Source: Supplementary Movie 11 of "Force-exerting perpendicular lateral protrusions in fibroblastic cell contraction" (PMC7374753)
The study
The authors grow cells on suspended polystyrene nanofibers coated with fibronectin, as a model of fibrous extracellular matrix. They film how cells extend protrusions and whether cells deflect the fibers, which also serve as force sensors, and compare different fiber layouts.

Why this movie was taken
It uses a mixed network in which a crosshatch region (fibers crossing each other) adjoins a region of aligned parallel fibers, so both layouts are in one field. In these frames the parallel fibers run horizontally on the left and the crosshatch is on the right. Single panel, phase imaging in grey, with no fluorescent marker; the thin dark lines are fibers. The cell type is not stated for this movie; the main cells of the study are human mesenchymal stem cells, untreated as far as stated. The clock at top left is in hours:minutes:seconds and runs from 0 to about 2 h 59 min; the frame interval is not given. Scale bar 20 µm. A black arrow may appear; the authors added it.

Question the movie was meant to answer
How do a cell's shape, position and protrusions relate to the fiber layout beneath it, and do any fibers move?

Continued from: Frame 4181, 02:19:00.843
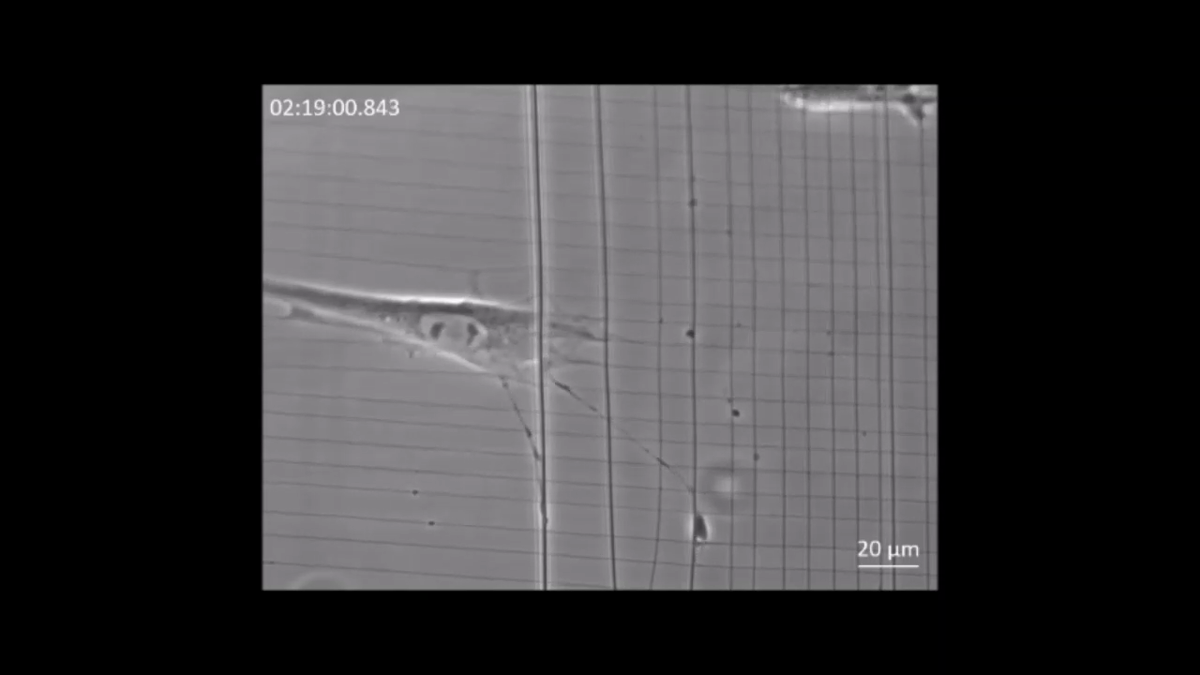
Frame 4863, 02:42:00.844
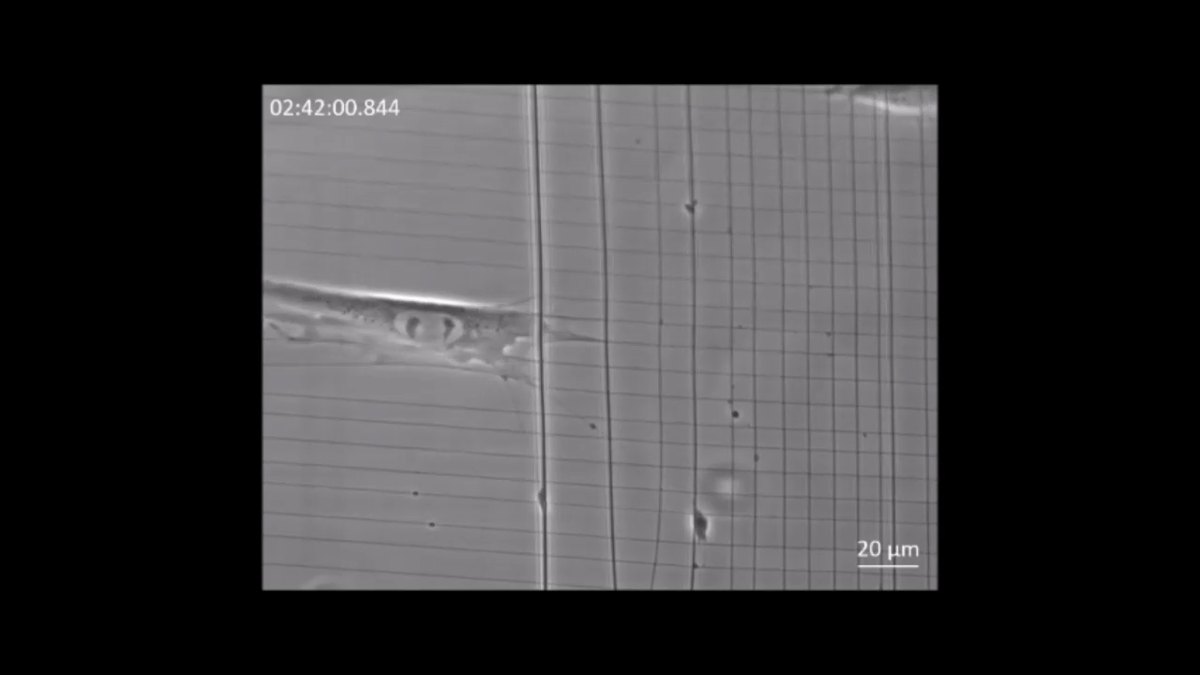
The main cell matures its lateral protrusion into a force-bearing bridge, then loses it. Its tip spreads along the gripped fiber by clock 2:20, two struts join the flank at 2:21, and membrane fills between them by 2:23–2:24 into a small web with arched sides. The fiber is drawn into a shallow V, about 4.6 µm off line. By 2:25 the web has pulled back from the fiber, which is still bent, perhaps through an unseen strand. At 2:26 the protrusion is gone and the fiber is straight again. This rise and elastic recoil is the clearest evidence here that the cell pulls its fibers, probably through myosin contraction.

The fiber below the lower flank bows further, from about 2 to 5 µm toward the cell, as spikes run along lower aligned fibers and thin membrane fills the flank.

The nucleus advances fairly steadily by about 8 µm in 23 minutes, fitting gradual easing of rear restraint. The border-fiber thread shortens to a faint strand, and its distal remnant creeps about 7 µm toward the cell. The crosshatch thread fades after 2:23, but its bead keeps sliding about 26 µm bodyward, so a very thin tether probably persists. A single taper still holds the second thick fiber.

A bead on the fourth vertical fiber travels about 42 µm away from the crosshatch remnant by 2:26 and merges with another. The second cell rounds up, then largely leaves view.

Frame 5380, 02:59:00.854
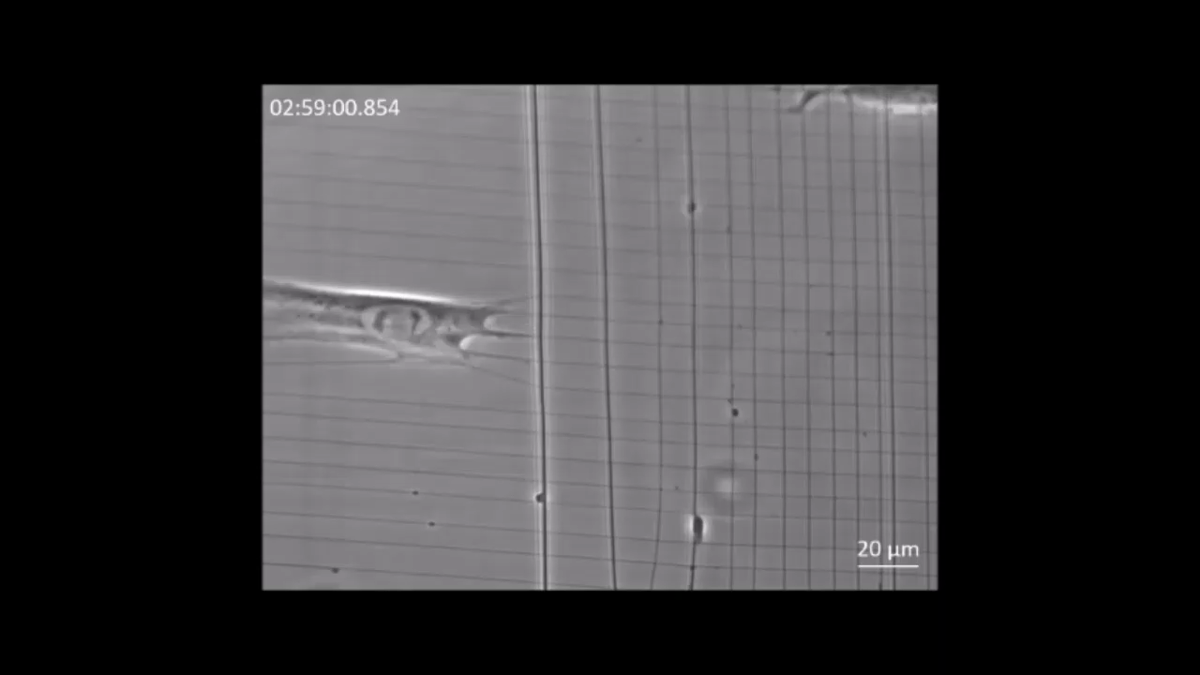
The main cell is now releasing the crosshatch and pulling its rear toward the parallel region. The nucleus advances only about 1 µm by clock 2:47, but about 11 µm in total, fastest after 2:53. The taper on the second thick fiber thins and is gone by 2:56, so weakening and loss of this anchor probably helped free the body. Rounded gaps deepen between the remaining rear prongs, as expected when contraction pulls a web back between surviving adhesions.

The bead from the crosshatch thread crosses the border fiber by 2:53, about 28 µm closer, then disappears near the cell, strongly supporting an unseen tether. Remnants left on fibers become compact, probably severed membrane fragments.

The aligned fiber under the lower flank stays bowed by about 4–6 µm toward the cell, and the upper fiber angles inward behind the nucleus. Fibers farther out lie at rest. The cell thus ends gathered onto a few fibers that it still draws together, fitting continued contractile pull.

The second cell extends a curved process back into view.

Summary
The main cell, probably a mesenchymal stem cell, moved from the crosshatch into the parallel region, carrying its nucleus roughly 100 µm in about three hours. Fingers generally advanced first along fibers. Thin membrane then spanned between them, probably as actin pushed forward where adhesions to fibronectin could form. Tense, concave edges, recoiling tips and bent fibers suggest myosin contraction pulled against those adhesions.

The cell lost its upper end by clock 3 min and probed the aligned fibers by 10. It lengthened its front before its crosshatch tail recoiled at about 28–32, and most of its nucleus crossed the border fiber by 40. From about 37 min its fan bent the aligned fibers. It tried several directions: arms along the border fiber until 1:24, then a crosshatch arm that grew until about 1:42 and thinned to a thread by 2:05. Meanwhile the arm on the aligned fibers persisted. At 2:14–2:26 the cell built a lateral bridge at the authors' arrow, pulled a neighbouring fiber with it, and lost it. The nucleus then advanced slowly, and faster after 2:53, ending in a spindle along the parallel fibers.

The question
The movie answers both parts for this one cell. Shape follows layout: it lies along two neighbouring fibers in the crosshatch at clock 0, bridges both regions obliquely at 18:00, forms a many-armed kite on the border fiber at 43:00, a teardrop with arms in both regions at 1:42, and an aligned spindle at 2:59. In the crosshatch, protrusions mostly track existing fibers and branch or turn at crossings. In the parallel region the cell also reaches across the bare gap, nearly at right angles to the fibers; the authors' legend calls this a perpendicular lateral protrusion.

Fibers do move, but mainly in the parallel region. Fan fibers bowed by up to about 5.5 µm at clock 50 and returned to rest as the web let go. The bridged fiber was drawn in about 4.6 µm and straightened between 2:25 and 2:26. The fiber under the lower flank stayed bowed 4–6 µm at the end. Crosshatch fibers shifted by less than about 1 µm, and their visible curves persist after the cell leaves, so those are mostly slack. No force can be given without fiber diameter and span.

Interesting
1. The two layouts may differ in compliance. Cells can bend free fiber spans sideways (PMC5809563), and crossings probably brace the crosshatch. I am sure of the difference in movement here, less of its cause: the cell may also pull differently. Calibrating fiber stiffness in both regions would separate these.

2. Rear anchors may set the pace of the nucleus. It sped up as the tail recoiled (28–32) and around the loss of a rear taper (about 2:56). I am moderately sure of the link, less of the cause. Laser-cutting a rear process, with and without myosin inhibition, would test it.

3. An established front did not stop renewed probing behind. The cell built a long crosshatch arm at 1:24–1:42 while keeping its aligned arm, suggesting polarity stays open to competition. Imaging Rac activity and adhesions in many cells at such borders would test whether layout biases the winning arm.

4. Material left on fibers stays mobile: one bead crept toward the cell and jumped back, and another slid from the crosshatch thread to the cell by 2:53. Unseen membrane tethers are likely; a membrane dye would show them.

